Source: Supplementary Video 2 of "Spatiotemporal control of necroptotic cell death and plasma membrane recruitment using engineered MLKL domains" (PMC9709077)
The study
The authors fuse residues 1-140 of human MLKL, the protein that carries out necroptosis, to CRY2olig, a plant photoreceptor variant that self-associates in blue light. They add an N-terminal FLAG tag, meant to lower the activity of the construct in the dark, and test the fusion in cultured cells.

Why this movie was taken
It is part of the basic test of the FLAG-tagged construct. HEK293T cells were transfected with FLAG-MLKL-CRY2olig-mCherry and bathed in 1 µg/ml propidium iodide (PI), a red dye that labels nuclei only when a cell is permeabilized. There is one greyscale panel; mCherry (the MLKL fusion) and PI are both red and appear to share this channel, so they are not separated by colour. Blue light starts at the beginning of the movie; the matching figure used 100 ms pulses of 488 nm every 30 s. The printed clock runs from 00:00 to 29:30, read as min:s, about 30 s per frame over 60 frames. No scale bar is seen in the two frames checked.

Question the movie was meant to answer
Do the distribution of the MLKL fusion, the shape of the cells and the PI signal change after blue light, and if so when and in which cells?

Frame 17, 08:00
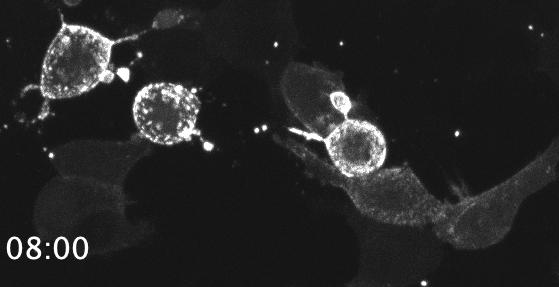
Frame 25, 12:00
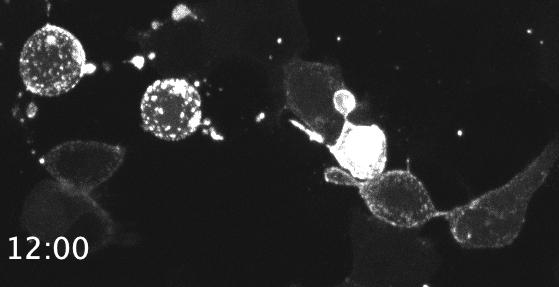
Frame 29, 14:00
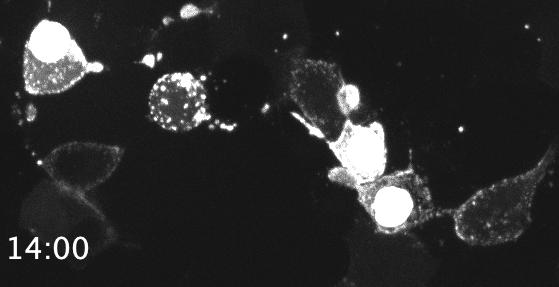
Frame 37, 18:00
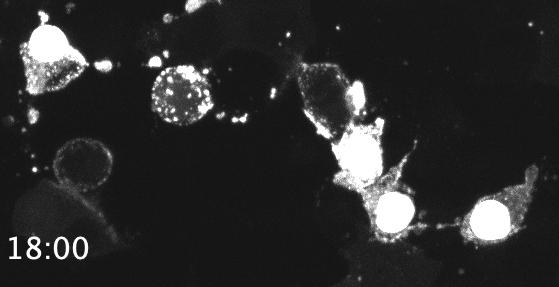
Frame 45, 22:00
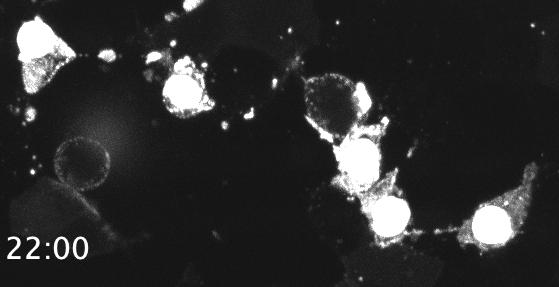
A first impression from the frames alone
PI fills nuclei from one side, the side where contents leave. In the cell above the central one, PI at 22:30 saturates only the half of the nucleus toward the central cell's old bulb, with haze on that side. The notes record a similar partial fill in the central cell at 09:30. In the dim sphere at 22:30 the far left margin of the nucleus is still grainy and incomplete, while the side nearer the earlier plume is saturated, a third case. Inference: dye enters at a local breach and DNA captures it as a moving front, so the nucleus records where the membrane opened. Uneven chromatin, focus or saturation could mimic this.

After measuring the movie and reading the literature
Death dye often enters nuclei from leaking side
When light-activated MLKL bursts a cell, the DNA dye can light up one side of the nucleus first, roughly facing the leak in three clear cells and facing a visible membrane gap in one more, an effect already known from cells punctured by ultrasound bubbles.

Light-clustered MLKL opens the plasma membrane, and propidium iodide (PI) then lights up the nucleus. The first reader proposed that the nucleus fills from the side where contents escape.

Limits first. The main movie is saturated, single-channel and sampled every 30 s, so it cannot show why dye arrives on one side. A breach itself is visible in only two cells across the movies analysed: one agrees (Video 4), one at first does not (Video 7).

The one-sided fill is real. Five of seven nuclei are incomplete in their first stained frame, and three of seven have a direction stable to mask choice: the central cell, the cell above and a right-hand cell the reader missed. In those three the tilt is 0.32-0.38 of the mean and drops to about 0.02 or less one frame later. The dim sphere's unfilled left margin is visible but its angle is fragile. Two nuclei were saturated at onset.

Haze beside each dying cell marks escaping contents. In the three robust cells fill and haze differ by 30, 17 and 62 degrees (mean cosine 0.76, p 0.03, post hoc). Across 54 plume settings that cosine ranges from 0.21 to 0.99, median 0.91; only the right cell is tight. A further control went against a simple reading: in the right and upper cells the nucleus already sat off-centre toward the filled side, within 21 degrees, so short distance could explain the direction.

Video 4 is the best case, with Sytox displayed apart from the fusion. A gap opens in the annexin-stained membrane at lower left; 30 s later stain begins at the nuclear edge facing it (211 degrees) and crosses over several minutes until nearly even. Fixed chromatin does not explain that.

In Video 7 a breach opens at upper right, but the first red gain is on the opposite side and only later is it strongest near the breach. Draining mCherry, RNA staining or a second opening could account for this; none was tested. Video 1 shows gradients without a located breach.

My reading: dye enters locally and is captured where it first meets nucleic acid, about 70% likely for these four cells. The correlation is seen; the binding front is inferred. 'The nucleus records where the membrane opened' is not established as a rule.

The source paper reports breaches followed by PI, calling PI sudden; I found no fill direction. The effect is in print for ultrasound pores: nuclear SYTOX Green rises 'starting at the side of the membrane pore' (PMC5574961). What remains new is the MLKL setting.

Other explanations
1. Uneven chromatin or nucleoli: about 7%. It predicts a lasting pattern; in Video 4 the tilt falls 15-fold, leaving a small dark patch. Saturation prevents this test in Video 2.
2. Nucleus position or contact with the membrane, with dye entering over a wide area: about 12%. Nucleus offset is 21 deg from the fill in the right and upper cells and 48 deg in the central cell (5 px offset), so it fits nearly as well as the plume. Dim sphere (129 deg) is against it but fragile; the middle sphere's offset is only 2 px and uninformative.
3. Focus, tilt or collapse during rupture: about 8%. Cells shrink and nuclei move. It does not readily predict minutes of progressive filling in Video 4.
4. Display saturation: sharpens the boundary and hides later gradients, but cannot by itself create opposite directions in different cells. A contributor.
5. Several or out-of-plane openings: likely in Video 7, possible in the two-lobed central plume. In Video 7, PI on cytoplasmic RNA or mCherry leaving the nucleus are alternatives; one channel cannot separate them.

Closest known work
PMC5574961 (opened, passages) is nearest: ultrasound-made pores in BLM cells; SYTOX Green enters at the pore, and nuclear signal rises 'starting at the side of the membrane pore', then evens out over minutes. Same phenomenon and reading. What is left as new: it occurs in MLKL-driven rupture, in 1 cell with a visible gap and 3 with a rough plume match.
PMC5910485 (opened, passages): one-sided propidium and YO-PRO-1 entry after electric pulses; whole-cell, not nuclear or necroptotic.
PMC9709077 (source, opened): breach and later PI, no fill direction.
PMC7305196 (not opened, abstract opening): MLKL trafficking and membrane accumulation. PMC6294780 (not opened, abstract opening): pyroptosis dynamics. Neither was checked for fill direction.

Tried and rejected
Scan or illumination direction: rejected, robust fills point three ways. Static chromatin: rejected for Video 4 only. Counting all seven nuclei: rejected, two saturated and two fragile. Counting Video 7 as support: rejected, earliest gain is opposite the breach. Counting Video 1: rejected, tilts near 50 and 145 deg but no located breach. Nucleus-position control: run, and not excluded in the robust cells. Plume-setting sensitivity: run, median agreement high but minimum mean cosine 0.21 for the robust three. The bearing of the brightest fusion patch was not measured.

